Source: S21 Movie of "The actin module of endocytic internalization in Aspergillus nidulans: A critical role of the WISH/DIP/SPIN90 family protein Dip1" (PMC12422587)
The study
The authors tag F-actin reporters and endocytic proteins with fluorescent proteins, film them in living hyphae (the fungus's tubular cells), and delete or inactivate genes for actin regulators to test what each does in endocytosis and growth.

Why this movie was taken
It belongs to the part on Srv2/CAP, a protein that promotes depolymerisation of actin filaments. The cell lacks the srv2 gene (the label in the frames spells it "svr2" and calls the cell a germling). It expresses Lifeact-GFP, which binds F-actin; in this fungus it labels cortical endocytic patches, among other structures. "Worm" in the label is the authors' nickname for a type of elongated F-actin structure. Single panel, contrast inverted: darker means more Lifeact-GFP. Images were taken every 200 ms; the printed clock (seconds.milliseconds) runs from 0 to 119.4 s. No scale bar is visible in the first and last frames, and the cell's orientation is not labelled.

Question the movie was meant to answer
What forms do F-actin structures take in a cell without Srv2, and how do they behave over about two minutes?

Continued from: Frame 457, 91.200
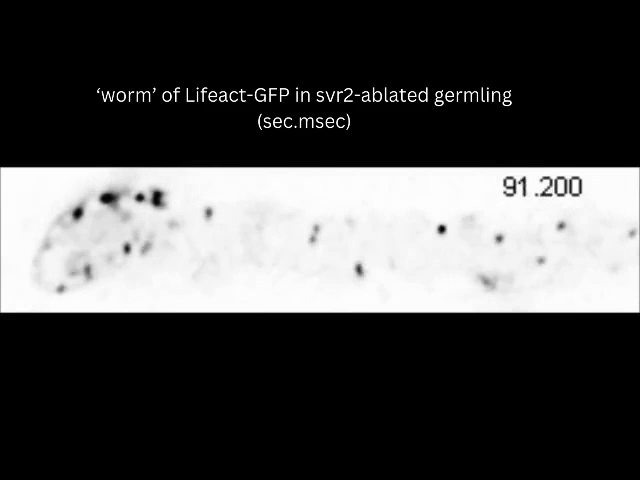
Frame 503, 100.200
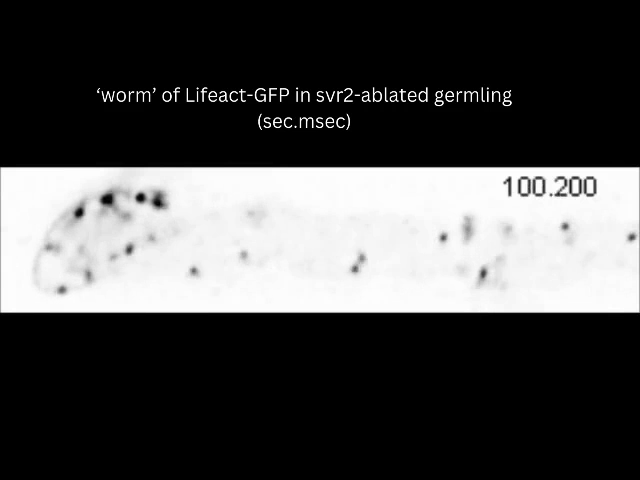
The original worm does not reform, so its collapse has lasted about 14 s, while the long-lived neighbour stays dynamic. The neighbour's hooked arm arches toward the new patch at the extreme tip by 94.2 s, then weakens and is gone by 97.4 s; the neighbour remains as a spot. At 98.4–99.6 s a thin, curved strand links the neighbour's side to the small apical patch along the edge of the tip zone, and it has largely faded by 100.2 s. Such thin bundles form here but do not sustain themselves.

Farther back, the germling concentrates F-actin into another assembly. At the cortex an oblique streak at 91.2–91.6 s blurs into a cloud by 92.8 s, then condenses by 96.4 s into a dense, short oblique rod with a faint tail, held to 98.8 s. Bundling or assembly at the cortex could produce this, as could movement into focus. On the opposite cortex, a compact patch at 94.2 s spreads into a faint strand, then partly restrengthens as an elongated patch by 100.2 s, so patch and elongated forms seem interchangeable.

The patch just behind the apical cluster, present since about 50 s, persists until 98 s, then blurs within about a second, probably through disassembly. The apical patches barely change, showing continued uneven turnover.

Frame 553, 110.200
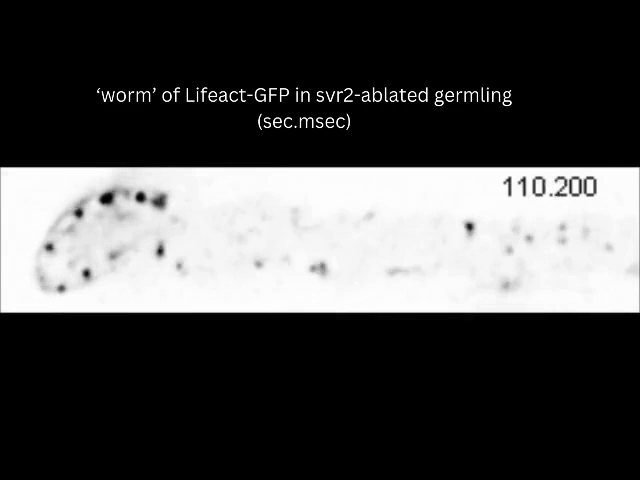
The germling dismantles the newest F-actin rod within about 8 s, so bundles farther back are also temporary without Srv2. The rod holds until 101.8 s, thins by 103.6 s, splays into a faint fan by 105.2 s and is almost gone by 108.6 s. That order suggests unbundling before depolymerisation, though defocus could contribute. The elongated patch on the opposite cortex does the reverse, condensing into a strong compact patch that persists, which supports interchange between the two forms.

Beside the rod, Lifeact-GFP marks a thin axial strand, longest at 106.8 s, which then shortens and lies nearer the apex. It is probably a cable sliding, or growing at the front while losing its rear. A mid-cell patch, strong from 101.8 s, also shifts toward the apex after 106.8 s, perhaps as actin carried on an internalised vesicle, and looks like a small cluster of spots at 110.2 s.

No worm reforms near the apex. A compact patch assembles just behind it by 108.6 s, while the densest apical patches barely change.

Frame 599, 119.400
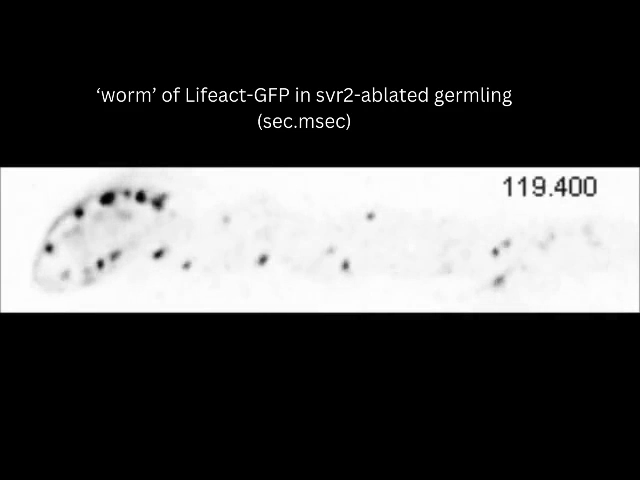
The worm's long-lived neighbour disassembles at last: it holds until about 114 s, then fades over about 2 s, leaving a faint brush of strands beside which a new patch assembles by 117 s. The patch at the extreme tip, where the worm had ended, stays strong to 117 s and is gone by 119.4 s. Even these slow patches therefore turn over without Srv2, while the opposite apical patches barely change.

Farther back, the patch that had condensed from an elongated form also comes apart, so interchange between forms did not stabilise it. It blurs at 113.2 s, is compact again but deeper in the cell at 114.8 s, then leaves a faint ring at 116.4 s and is gone by 117.8 s. Opening around an internalised organelle before depolymerisation would fit; defocus is possible.

The axial strand slides toward the apex until 113.2 s, then gives way to spots near its leading end and, by 117.8 s, one compact spot that moves on apically. The cable may have condensed, or a patch-derived vesicle replaced it. Opposite the lost patch, near the site of the third rod, Lifeact-GFP strengthens into an oblique patch with a faint tail.

No worm reforms. Without Srv2, F-actin thus still forms dynamic patches and strands, alongside apical patches and bundles that can last tens of seconds; without a wild-type cell here, how abnormal this is cannot be judged.

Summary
The germling builds branched actin networks at its cortex to drive endocytosis, then dismantles them for reuse. Srv2/CAP normally promotes the dismantling. Without it, Lifeact-GFP still marks patches that come and go within seconds, alongside much longer-lived assemblies. The original worm lies near the probable apex at 0 s, shortens to a stub by 15 s, re-extends to its starting length within about 1.5 s near 42 s and leaves the cortex by 48 s. It then joins and releases its neighbour and several apical patches until about 82 s, and collapses between 83 and 86 s without reforming. A second assembly opens from a ring by 26.8 s, zips into a rod by 40 s, travels away from the apex, and breaks down by 51 s. A third, short rod farther back lasts roughly 96–105 s. Patches along one side of the apex persist throughout, and the rounded end does not measurably advance. Filament sliding, crosslinking, severing and tilting could all contribute; none was measured directly.

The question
In this cell F-actin forms compact patches, elongated or tailed patches, dense worms and rods, faint rings, and thin strands that are probably cables. Most patches last seconds, but the one just behind the apical cluster lasts about 48 s, and the original worm over 80 s (0 to 83.2 s). Worms bend, splay, re-condense, attach to patches (54.0 s), separate (77.2 s) and travel (26.8–48 s; a straight rod at 40.0 s), and none remained near the apex at 119.4 s. The movie answers clearly which forms appear and that they are dynamic, but only partly how they behave. Display contrast is rescaled from frame to frame, and tilt or defocus can mimic assembly or loss: the worm's corrected signal triples and falls back within about 5 s around 43 s while its neighbour stays steady.

One cell cannot show that losing Srv2 causes worms. Indeed, another movie of the study (S9) shows worms moving away from the tip in a hypha with no deletion stated. Unusually long patch lifetimes are a better candidate effect: with the same tracking, 4 of 121 patches behind this apex lasted over 20 s (longest 48 s), against 2 of 550 (longest 22 s) in a Lifeact-GFP hypha with no deletion stated (S5), though imaging and growth differ. In budding yeast, by contrast, loss of Srv2 does not strongly affect patch dynamics (PMC5014199).

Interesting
1. The worm repeatedly joins the same neighbouring patch (54, 65–66 and 81.6 s), while its other end contacts three different apical patches in turn (about 52, 56 and 83 s). Patch networks might capture or feed bundles through shared crosslinkers such as fimbrin. I am fairly sure of the repeated contact, unsure of a physical link. Fast volumetric imaging with labelled fimbrin and Arp2/3, plus photobleaching one partner, would test it, and would also separate tilting from assembly.

2. The second rod moves away from the apex at about 0.1 cell width per second with both ends advancing, so it probably slides as a unit. Formin-driven cable flow or myosin could power this. So could microtubules, along which severed actin cables move toward the hyphal body in this fungus (PMC4860496). The caption of another movie of the study (S29) reports that worms and cables are absent when the formin SepA is inactivated, which points to a formin origin. I am confident of the displacement, not the mechanism. Bleached marks would separate sliding from treadmilling; conditional myosin mutants or microtubule depolymerisation would test the driver.

3. Faint rings precede a rod (by 26.8 s) or a patch (79.4–80.8 s), and F-actin repeatedly borders a rounded, weakly labelled zone at the tip (48–54, 88 and 98–100 s). Actin may wrap organelles. My confidence is low: rings could be looped bundles, and the tip zone's other side is simply the apical cortex. Co-imaging endosome, vacuole and nuclear markers, in wild type too, would test this.

